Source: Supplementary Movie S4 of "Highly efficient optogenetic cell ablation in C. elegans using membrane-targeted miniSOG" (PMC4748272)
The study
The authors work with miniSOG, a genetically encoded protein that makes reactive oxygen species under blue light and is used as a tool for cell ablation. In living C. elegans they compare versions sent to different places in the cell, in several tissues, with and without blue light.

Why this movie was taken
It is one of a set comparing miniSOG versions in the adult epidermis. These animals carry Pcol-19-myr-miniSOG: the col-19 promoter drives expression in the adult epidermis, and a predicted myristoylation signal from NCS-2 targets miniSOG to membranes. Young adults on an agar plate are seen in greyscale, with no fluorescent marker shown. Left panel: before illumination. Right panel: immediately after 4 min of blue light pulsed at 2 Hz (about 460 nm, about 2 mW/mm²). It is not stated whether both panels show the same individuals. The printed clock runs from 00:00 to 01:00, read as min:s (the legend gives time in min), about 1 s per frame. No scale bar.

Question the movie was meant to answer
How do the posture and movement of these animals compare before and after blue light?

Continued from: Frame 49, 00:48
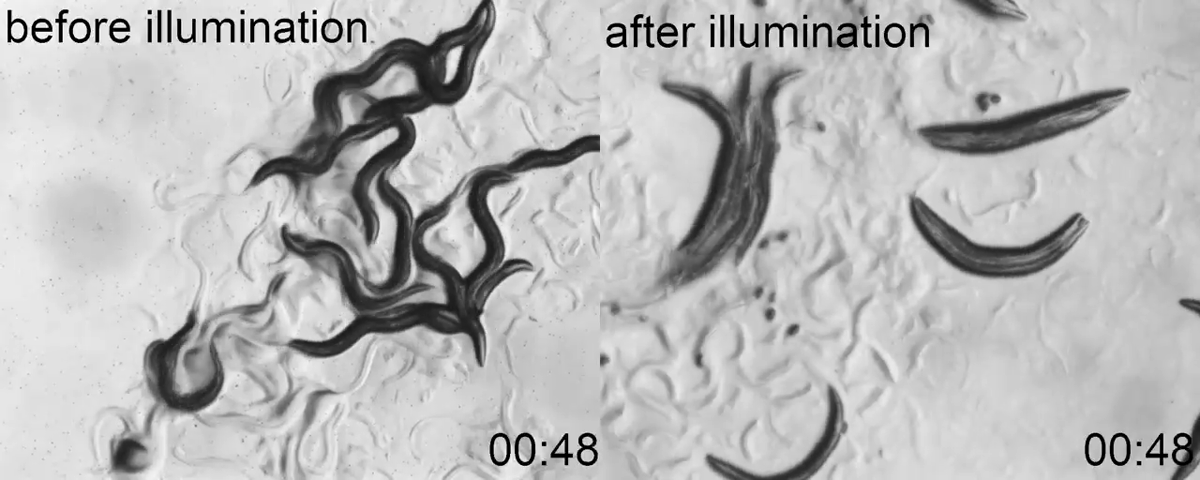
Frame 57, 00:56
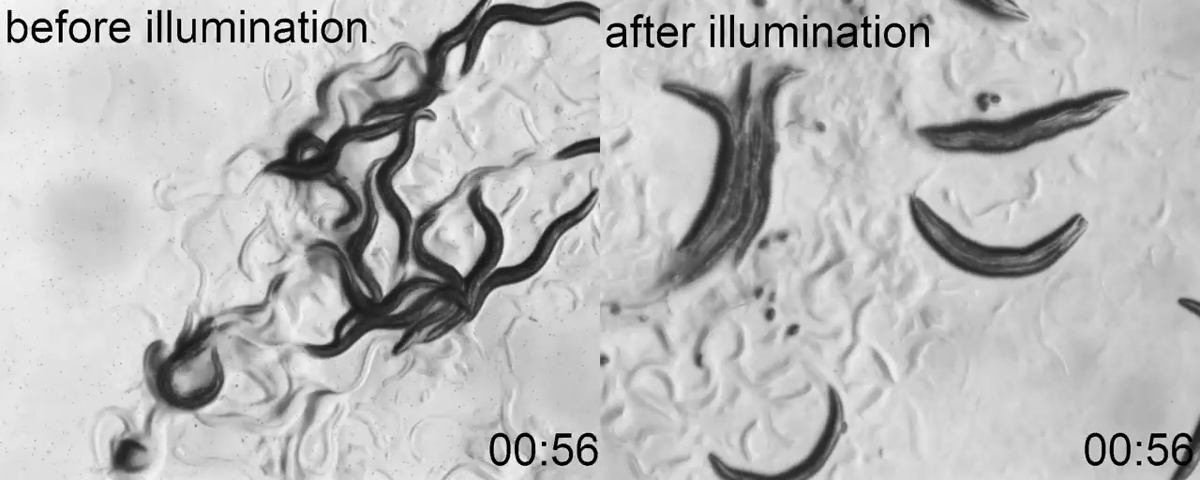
Before illumination, the motor circuits keep generating waves as worms leave contact and spread onto open lawn. One worm pushes its leading end out of the lower group, swings it first one way and then the other, and by 00:56 trails a full alternating wave to the edge of view. Head steering is thus setting bends that the body behind follows. In the middle, two neighbours slide past each other in opposite directions, one down into the lower group and the other up to the upper cluster, so each keeps its own rhythm despite contact. Another worm crawls out of the upper cluster, and bodies that slid away leave an empty groove. The ring-shaped worm mostly reshapes its end in place.

After illumination, the straight pair's drifting bend reaches a point on the blunt side of midbody at 00:50-00:51 and fades by about 00:52. New shallow bends appear from 00:53 and are clear at 00:56. The bundle's left-hand worm bends at 00:49-00:50 and again at 00:55, and the lone adult bends near one tip at 00:56. The adults therefore remain weakly active but fail to convert bending into thrust, and none crawls.

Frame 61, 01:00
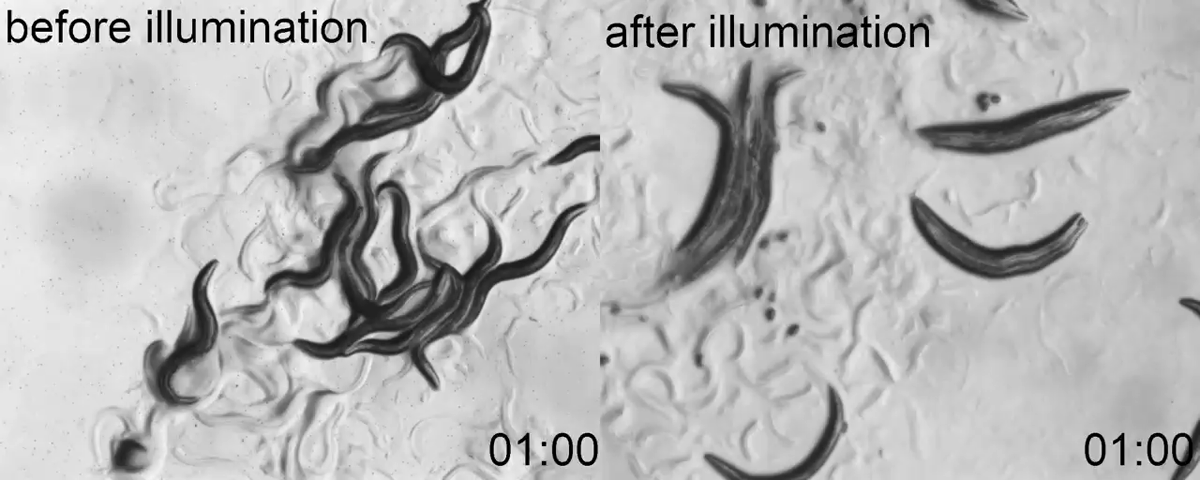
Before illumination, the motor circuits are still steering, propelling and turning these worms as the minute ends. The ring-shaped worm, which had mostly stayed in place, now pushes an end out of its loop and reaches onto open lawn, so its long stay was not paralysis. Between the clusters, one worm leads its tip down past a neighbour's, then bends away with an alternating wave behind it, while that neighbour unfolds its hooked end and slides the opposite way. Another draws its outer end back, then hooks it by 01:00, possibly a reversal leading into a turn.

After illumination, the straight pair's bends ease while the arced pair gains a slight midbody bend at 00:59-01:00. Muscle is probably still excitable, but no adult crawls in the whole minute, so this is loss of effective locomotion rather than complete stillness. Epidermal damage probably disables movement indirectly, through internal pressure, ions, muscle attachment, or oxidants reaching the neighbouring muscle or nerve; the movie cannot say which. It has no matched control lit in the same way. In the paper's companion movie, adults with untargeted epidermal miniSOG still crawl after light, which argues against light alone, although its light dose is not stated.

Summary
C. elegans crawls when motor neurons pass alternating dorsoventral muscle contractions along a pressurised body. The epidermis beneath the cuticle supports this as a barrier and as the link carrying muscle force to the cuticle. Before illumination, this system works throughout the minute. Worms crawl in sinusoidal waves, probably reverse (00:05, 00:15–00:17), make deep omega-like turns (00:09–00:13, 00:17–00:20, 00:29–00:36) and keep their waves going through contact (00:22, 00:46–00:48).

After 4 min of blue light, which should make membrane-targeted miniSOG produce reactive oxygen species in the epidermis, the adults are already straight or in shallow arcs at 00:00, several of them probably stuck side by side, and none crawls by 01:00. Weak local bends, at most about 2% of body length, come and go in all the clearly visible groups: the straight pair (largest at 00:13–00:16), the arced pair (00:16, 00:27–00:32), the bundle's left-hand worm (00:19, 00:29–00:30, 00:40–00:41) and the lone adult at the edge (00:20, 00:32). Most do not travel, though one in the straight pair drifts slowly along the body (00:41–00:50). A tiny larva crawls normally among these adults (00:10–00:32). Damaged epidermis probably disables adult movement indirectly, through lost fluid, altered ions, failed force transmission or oxidants reaching muscle and nerve, but the movie does not show which.

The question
Before light, adults hold several bends and actively crawl, steer and turn; after light, they are nearly straight or singly arced and do not crawl. The movie answers this comparison clearly: 00:00 shows the posture difference, and 00:00, 00:13, 00:27, 00:41 and 01:00 together show changing positions before light and fixed positions after. The adults are not motionless, since weak bends recur throughout, so paralysis here means loss of effective locomotion and death is unlikely for those that bend. The cause is answered only partly: no matched illuminated control appears, the panels may show different individuals, and the onset and recovery are not filmed. In the companion movie of untargeted epidermal miniSOG, adults still crawl after light, which argues against light alone, but its dose is not stated.

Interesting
Weak bends recur in the illuminated adults. They could be contractions of body-wall muscle that escaped damage. In the companion movie with miniSOG in muscle, bodies after light change far less from second to second, which fits this, though it is one movie with different contrast. I am moderately confident they are active, but buckling is possible. Muscle calcium imaging, with and without blocked neurotransmission, would test this.

A larva about a quarter of adult length crawls out from the bundle, reverses and makes a sharp turn (00:10–00:23) among adults that cannot crawl. COL-19 is adult-specific (PMC10918475), so the larva probably lacks epidermal miniSOG and serves as an accidental comparison. Confidence is low to moderate, because it may have been sheltered from light or carry no transgene. Lighting marked larvae and adults together would test this.

The thick, streaked bodies are probably pairs lying side by side: each is nearly twice the width of a single illuminated adult. Single adults stay slender, so there is no good evidence here for shrinkage or hypercontraction. Confidence is moderate to high for pairing. Measuring separated worms' length and width through illumination would settle whether body volume or muscle tone changes.

Illuminated adults stop nearly straight or in shallow arcs, never deeply coiled, although deep bends were common before light. Dorsal and ventral muscle may have lost, or gained, tone together. Confidence is low, with so few animals. Filming the onset of immobility alongside dorsal and ventral muscle calcium would show whether both sides change together.

